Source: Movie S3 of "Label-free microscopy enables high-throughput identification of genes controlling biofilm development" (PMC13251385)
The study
The authors film bacterial cultures in microtiter plates by low-magnification brightfield microscopy, without stains or washing, and use image analysis to measure biofilm over time. They apply this to the human pathogen Streptococcus pneumoniae and to mutants of it.

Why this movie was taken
It shows the parental strain used for the mutant work, D39Δcps, a model strain with its capsule genes deleted. Cultures grow statically in Columbia broth at 37 °C; the usual seeding is about 10^3 cells/mL, though the density for this movie is not stated. Single panel, 4x objective, view of the well bottom. There is no fluorescent marker: grey level is transmitted light, and regions that scatter more light look darker. The authors normalise local contrast and background over time for display, so overall brightness is not a direct measure of cell density. Frames are 30 min apart, from 0 to 24 h (clock printed, hours:minutes). Scale bar 500 µm.

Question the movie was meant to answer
How does the appearance and spatial arrangement of the culture at the well bottom change over 24 h in this strain, and when?

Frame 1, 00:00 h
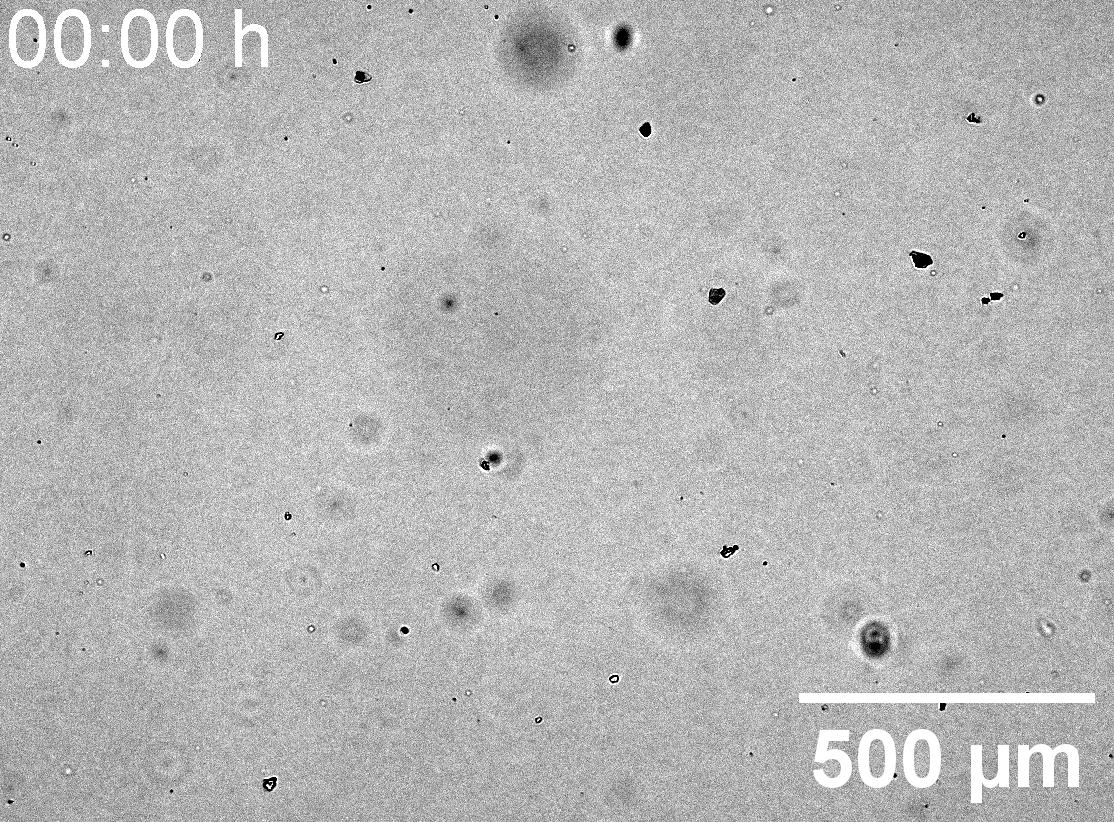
Streptococcus pneumoniae is a non-motile, fermenting coccus, about 1 µm across, that divides in one plane and so grows as pairs or short chains. Its polysaccharide capsule normally shields the surface and tends to weaken attachment; in other work capsule expression goes with less biofilm, probably because it hides surface adhesins [PMC5597970]. D39Δcps lacks it, so the wall, its teichoic acids and the choline-binding proteins they hold are exposed to plastic and to neighbouring cells. From other work, pneumococcal biofilms are held together by such surface contacts and by extracellular DNA, much of it freed when the autolysin LytA lyses part of the population [PMC12029793]. Growth also acidifies the broth with lactic acid and, where oxygen is available, adds hydrogen peroxide, so a closed well moves from rich medium to a stressful stationary phase. The movie asks when, along that course, cells at the well bottom become an organised community.

At 0 h the culture has no visible community: the bottom is an even field with no clusters, lawn or texture. At the usual seeding, cells would be very sparse, and a single pair is near or below what a 4x objective shows. The scattered angular specks, up to about 45 µm wide, and the blurred discs are probably particles and out-of-focus material already present rather than colonies; if so, they should not grow.

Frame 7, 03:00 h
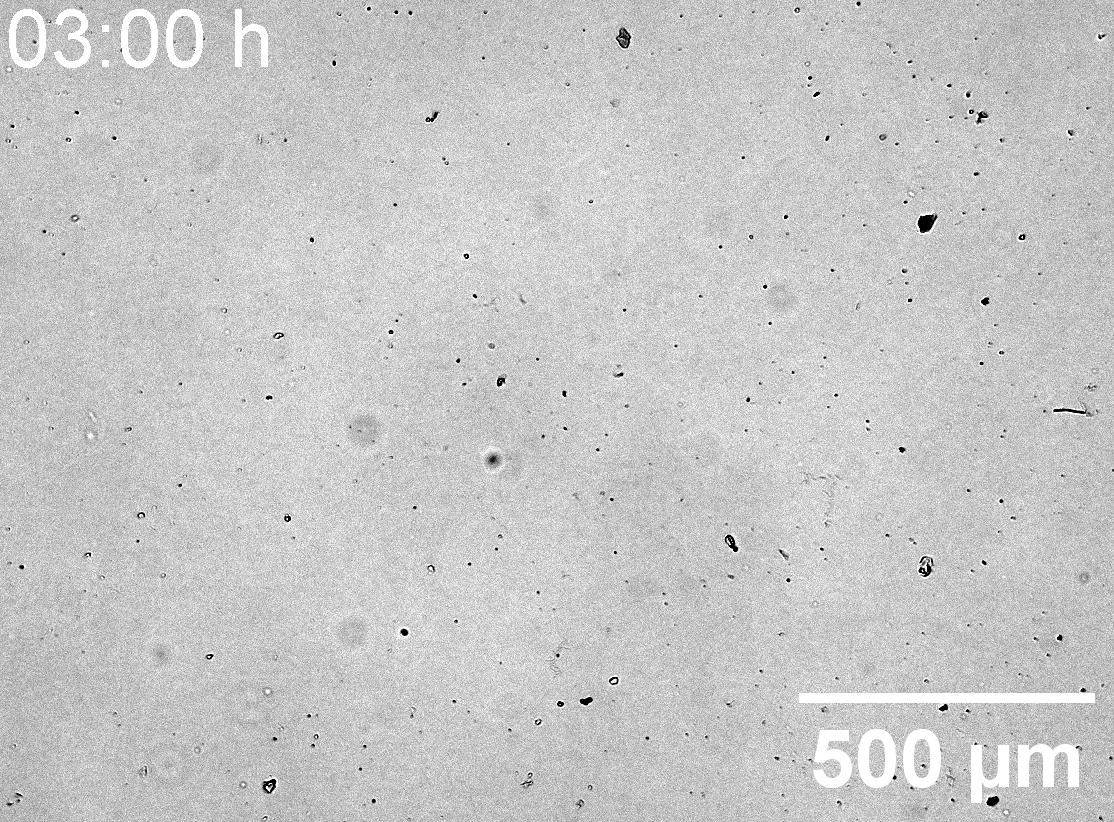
The first founders of the community are landing on the well bottom, and they arrive already as chains. At 2:00 a curved thread roughly 90 µm long hangs out of focus near the bottom, and by 2:30 it has gone from that place. Right of centre, nothing lies on the bottom at 2:00, but at 2:30 a faint curl about 50 µm wide is there, and by 3:00 it has become a beaded, branched or folded strand spanning roughly 85 × 95 µm. Shorter threads settle below centre from about 1:30 to 2:00 and above centre from about 2:00.

A thread of 50 µm or more, at about 1 µm per cell, is more than one newly seeded cell could make in two to two and a half hours even at a half-hour doubling. Some pneumococci were therefore probably carried in with the inoculum as chains or clumps, or several chains landed together. In other work, chains persist when the hydrolase LytB has not yet cut the septa between daughters [PMC4633669]. The strand's further gain by 3:00 probably combines division with uncoiling or with more of it coming to rest. No lawn, cluster or shared texture exists yet.

Small dark dots keep accumulating, fastest in the first hour and a half as blurred discs disappear. Most keep their size once landed, so they are probably settling particles, not microcolonies. Several large specks also moved or vanished early, so the initial material was not all fixed to the plastic.

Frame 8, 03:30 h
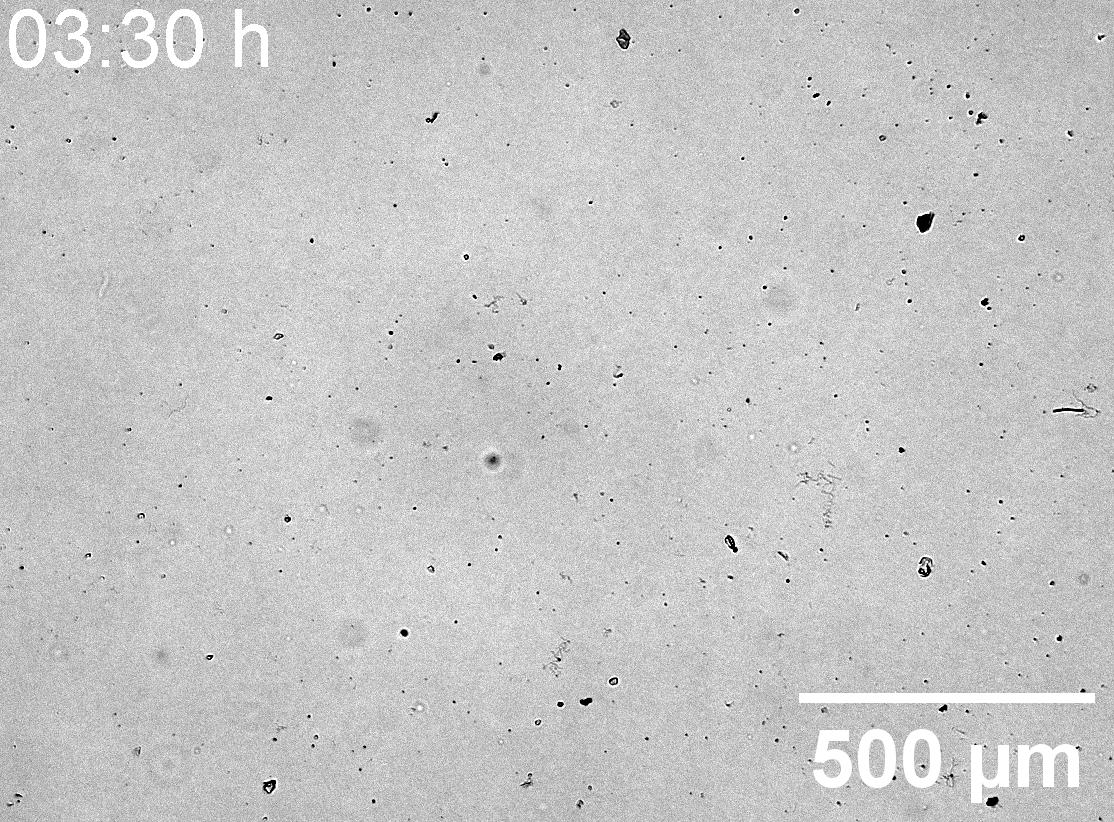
The pneumococci are now clearly growing as chains on the well bottom. Several threads present at 3:00 keep their positions but become darker and more kinked. The strand right of centre spans about the same area as before yet has tighter zigzags. A tangle around a small dark dot, below centre, goes from a faint curl to a folded cluster, roughly 45 to 65 µm long. Fainter threads elsewhere, including above centre and beside the fibre near the right edge, also become more distinct, while most compact particles keep their size.

Growth in place favours division over fresh settling for this interval. One doubling in about half an hour is plausible for pneumococcus in rich broth. Every cell along a chain adds length, so a chain held back by surface contact or drag probably buckles instead of lengthening straight; the kinks fit this. These are scattered, probably clonal chains, not yet a continuous biofilm.

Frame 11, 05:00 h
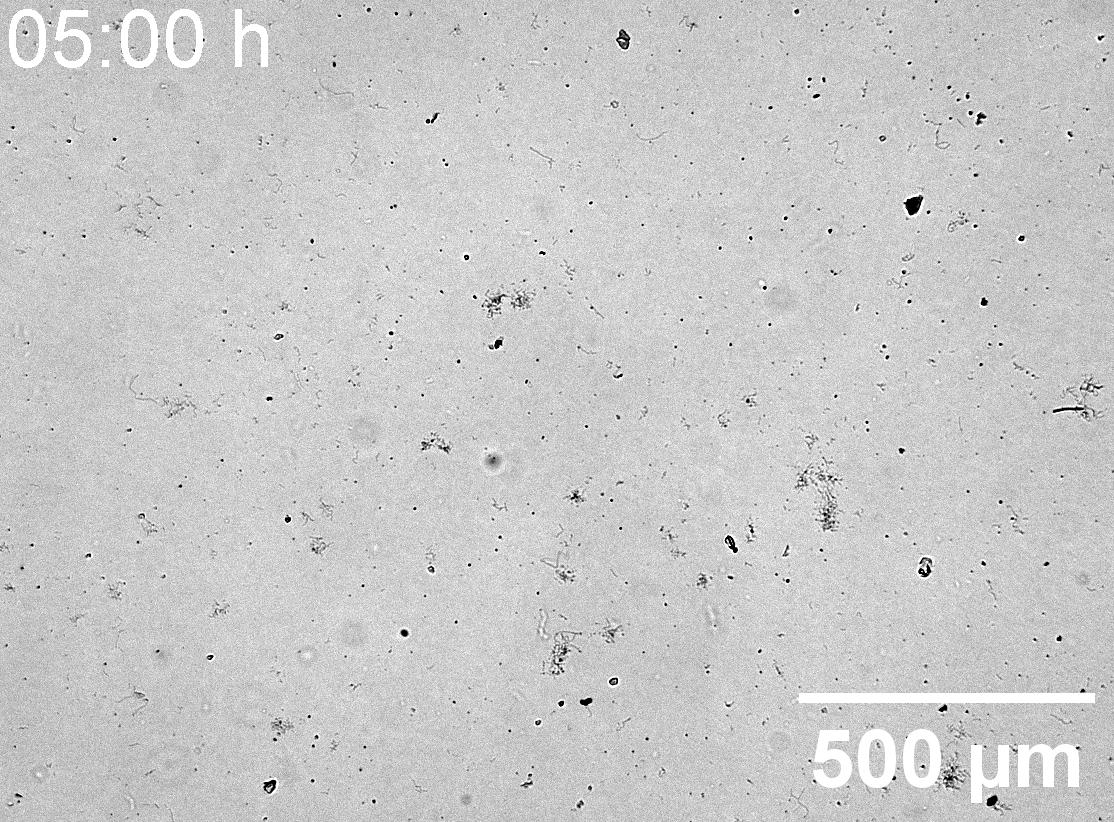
The attached pneumococcal chains are turning into compact microcolonies, mainly by dividing in place. Two curls above centre darken steadily into dense tangles that nearly touch, and the cluster below centre widens only from about 45 × 60 to 65 × 75 µm while filling in. The light blocked by the main strands rises about fourfold in these 90 minutes, or roughly two doublings at 40 to 45 minutes each, while that cluster's footprint not quite doubles, so footprint lags behind cell mass. Kinked chains are probably folding back and stacking on themselves, held by cell-to-cell contact and incomplete separation; matrix cannot be seen here.

Some small dark bodies I had grouped with settling particles have sprouted branched clusters, so a few were young colonies or particles carrying chains.

By 4:30 and 5:00, slender threads also appear where none were visible, and some blurred ones lie out of focus, probably chains that grew in the broth and are now sinking. The community is therefore seeded by both growth and arrival, but most of the bottom remains bare.

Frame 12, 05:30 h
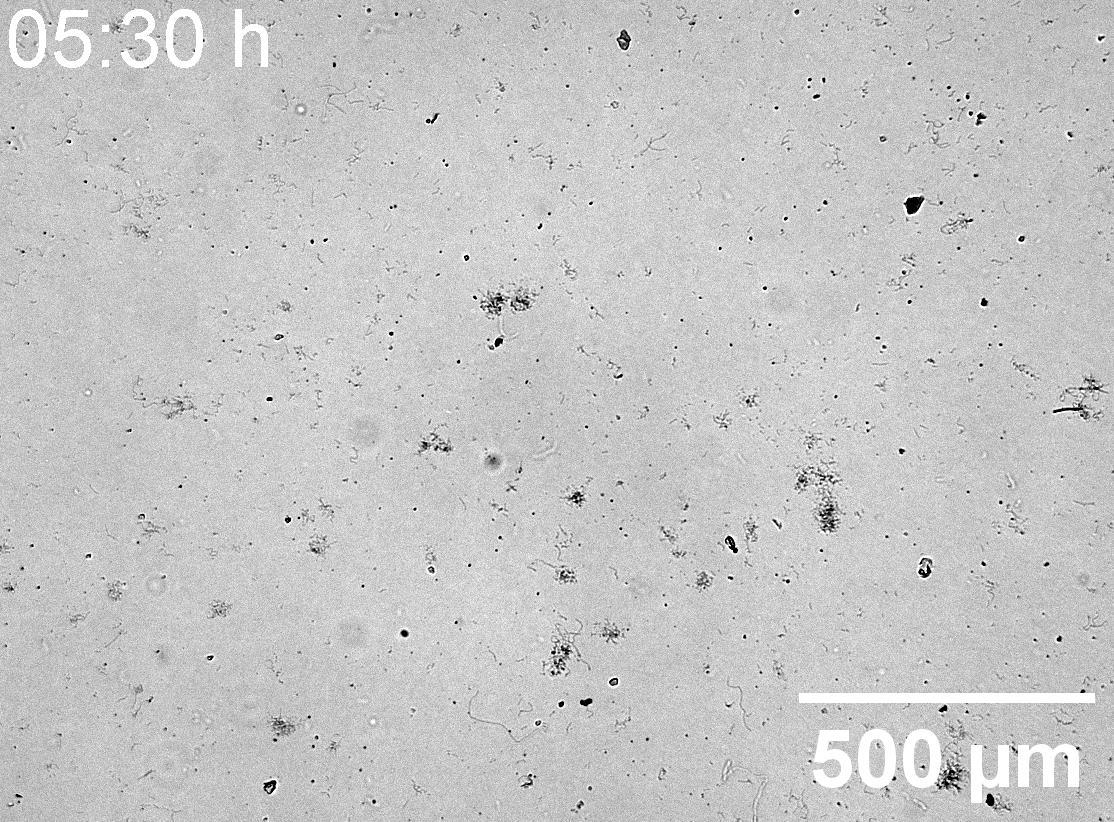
The pneumococci are now building the community in two ways at once. Established microcolonies keep growing in place: the paired clusters above centre darken and nearly merge, and the small isolated cluster near the middle widens from about 30-35 to 40 µm while its core fills in. The light blocked by these clusters rises about 1.5- to 1.8-fold in half an hour, a doubling time of roughly 40 minutes, with short chain ends pushed out around a crowded centre.

Chains are also arriving faster. Long curved threads now lie below the lowest central cluster where the bottom was bare at 5:00, one about 120 µm along its length. A chain that long probably holds a hundred or more cells, too many to arise there in one interval, so it probably grew in the broth and sank. Pale, out-of-focus threads, including one by the paired clusters, suggest more are still settling. Some loose loops lie against existing clusters, so entanglement may help hold newcomers. Many short new fragments dot the gaps, but no continuous lawn exists yet.

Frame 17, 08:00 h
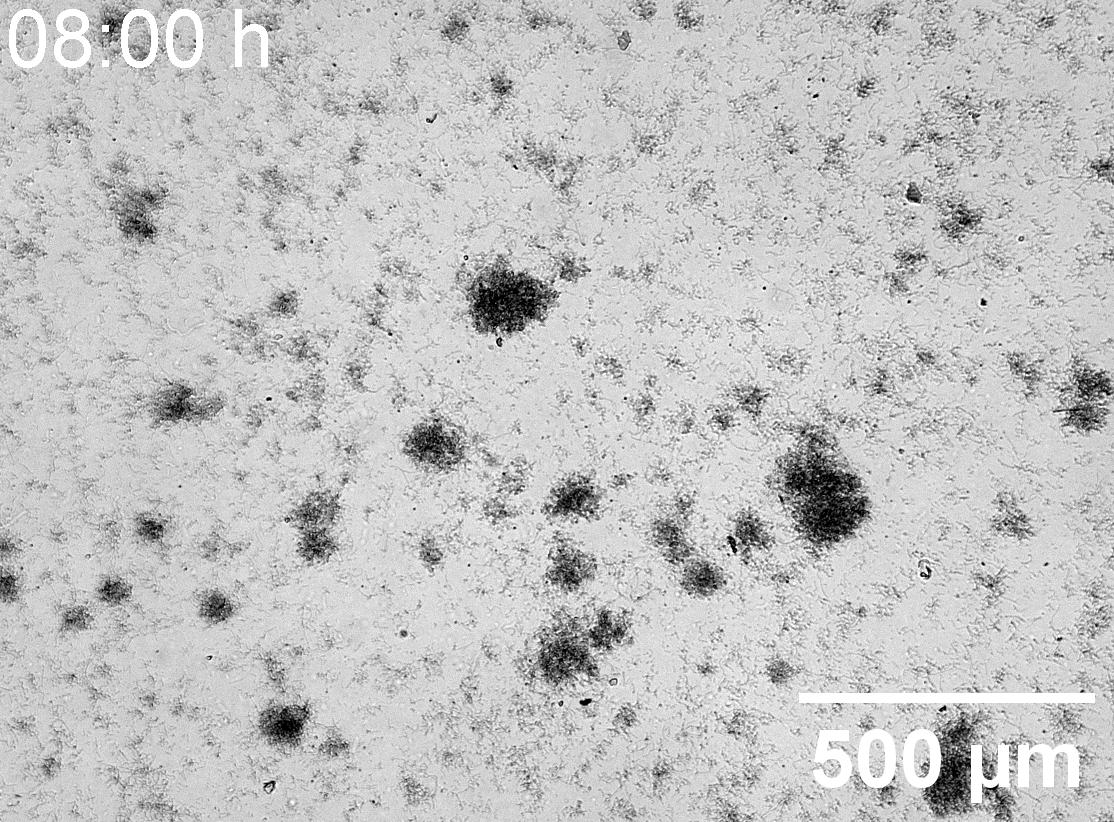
The pneumococcal microcolonies are now expanding and merging into thick aggregates, while the bare ground between them fills with chains. The paired clusters above centre fuse by about 6:30 and the larger pair to their right by about 7:30, without the founders moving together, so outward growth closed the gaps. The small central cluster widens from about 40 to 80-90 µm, roughly a fivefold gain in footprint, while the light it blocks rises about tenfold. Several separate aggregates show nearly the same rise, equal to one doubling every 40 to 45 minutes; cells hidden in dark cores could make the true pace faster, and captured chains could inflate it. Darkness outrunning footprint fits modest upward stacking, which the dense cores and soft outlines also suggest.

The clusters that led at 5:30 still lead, as expected if early founders keep their head start. From about 7:00, small tufts and a sparse mesh spread between them. The long chain that landed below the central clusters at 5:30 shows one source: it stays, breaks into zigzags by 6:00 to 6:30 as other threads join it, and has become a tangled tuft by 8:00. Landed chains thus follow the same kinking path as the first founders, with local division and further settling adding to the mesh.

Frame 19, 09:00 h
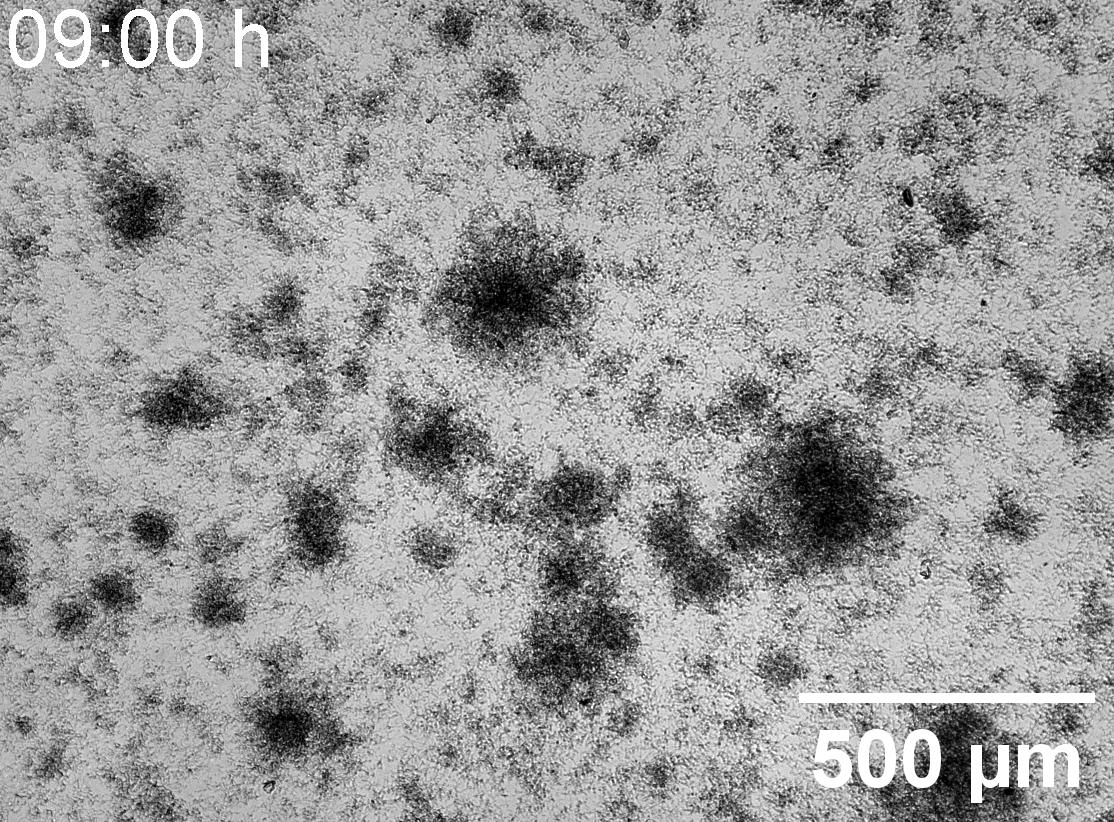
The pneumococci are closing the open ground and becoming a near-continuous mat studded with aggregates. Until 8:30 the gaps still hold separate tufts and threads; by 9:00 a fine granular mesh covers most of them, with only small bare patches left. The darkening of the gaps, above their earlier bare level, grows almost threefold in each half hour, faster than the roughly 1.6-fold that the earlier 40- to 45-minute doubling would give. Division of the many sparse chains is therefore probably joined by heavy settling from a dense broth population. The mesh is real structure, although turbid broth and display normalisation may add to the grey.

The aggregates widen without moving. The one above centre grows from about 150 to 215 to 275 µm, a roughly 3.5-fold gain in footprint within an hour, somewhat more than growth at the earlier pace would supply. Its dark core now sits in a looser, porous fringe. Chains probably splay outward from the margin, perhaps with slumping or trapping of settling cells; turbid broth could also soften the edge. The largest aggregate has joined its small neighbour, and the central clusters are linking up.

No clearing or detachment is visible, so this still looks like active growth.

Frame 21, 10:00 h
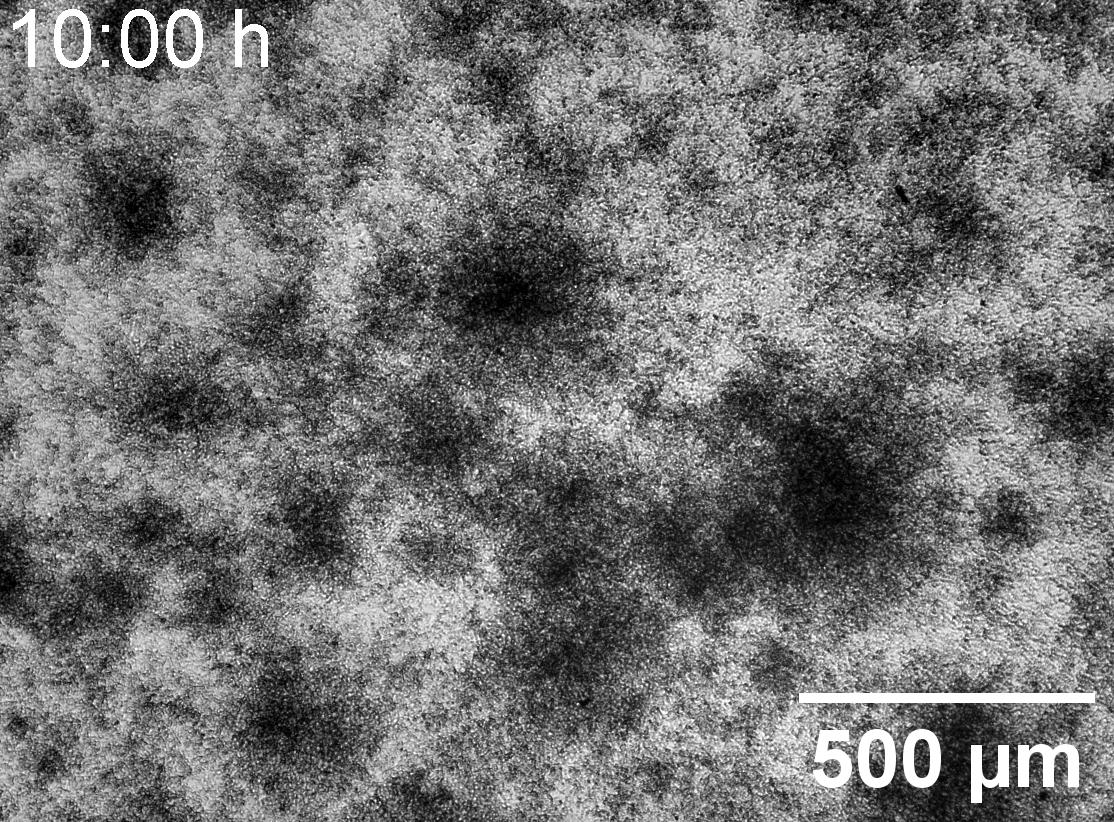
The pneumococci have closed the gaps and now form a confluent, uneven layer over the well bottom. At 9:30 bright ground still separates many clusters, but by 10:00 the threads and bare patches seen at 9:00 have given way to continuous grain. That grain is almost wholly replaced from 9:00 to 10:00, while the larger aggregates stay put, as expected if new cells keep covering the old surface. One to two more doublings plus cells settling from dense broth would be enough to do this. The gaps still darken about twofold in the first half hour, then less in the second, the first hint that expansion is slowing.

The founder aggregates stay in place as dark cores, but their margins dissolve into the surrounding layer. The largest one and the central clusters now share a dark region about 700-800 µm wide. Smaller aggregates stand out less, probably because the lawn around them thickened, since no cleared ground appears where they were. Crowded cores may also grow more slowly as nutrients run short and acid builds up.

Turbid broth above and contrast normalisation probably add to the blur, so single-layer cover and a thick biofilm cannot be told apart everywhere.

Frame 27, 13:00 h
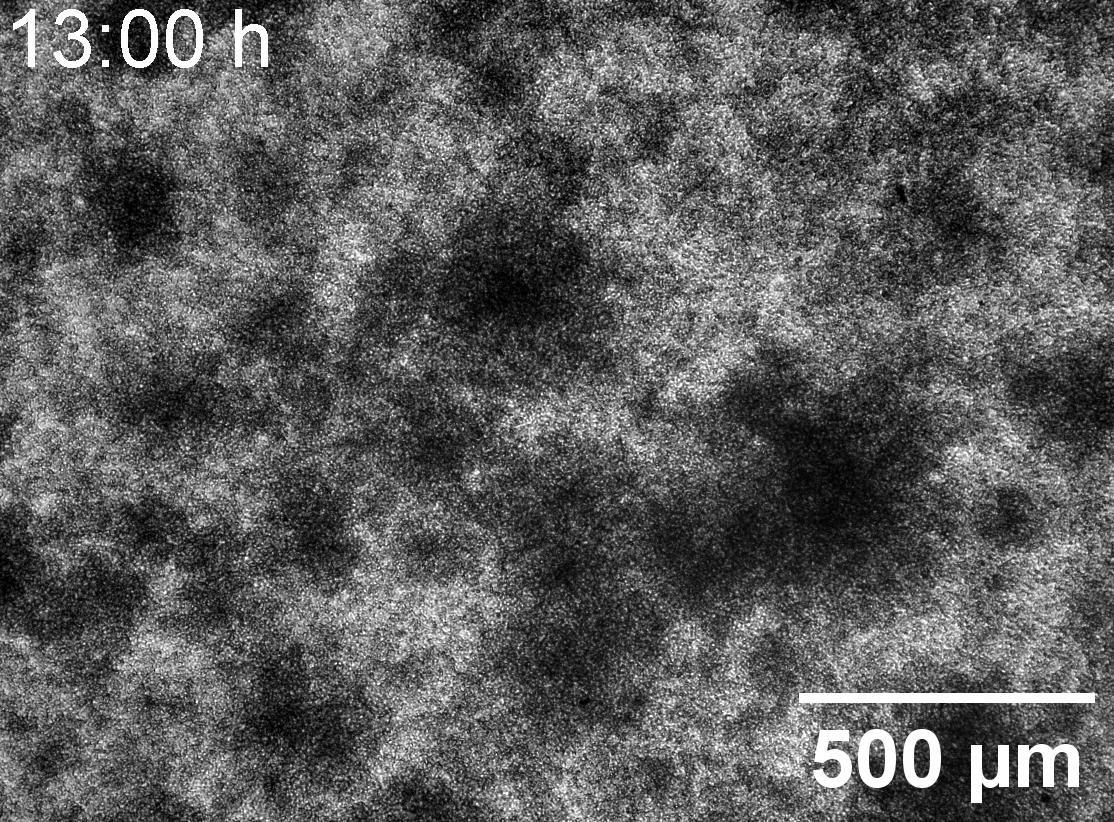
The pneumococci have gone from fast expansion to a near-plateau: the confluent layer keeps its architecture and its cells become fixed in place. The founder aggregates stay where they were, including the large one right of centre, and the small one beside it keeps nearly the same width. The fine grain, which had been almost wholly replaced in the hour before 10:00, is retained more and more from one hour to the next, and by 12:00 to 13:00 most of it persists. That is what a surface looks like when few new cells are being added and few existing ones shift. At the earlier 40- to 45-minute pace, three hours would bring about four doublings, or 16-fold more cells, and nothing here suggests such a gain. Net growth has therefore probably slowed sharply as sugar runs out and lactic acid accumulates.

The lighter ground between aggregates does dim slowly and its coarse grain becomes finer, while the dark margins spread slightly. Residual division or cells settling from the broth could thicken the thin areas this way, but turbid broth and the display normalisation could also contribute.

Such a stable pattern suggests a held-together community rather than freely drifting sediment. No cleared patch or detachment appears, so widespread LytA lysis is not evident, although scattered lysis would go unseen.

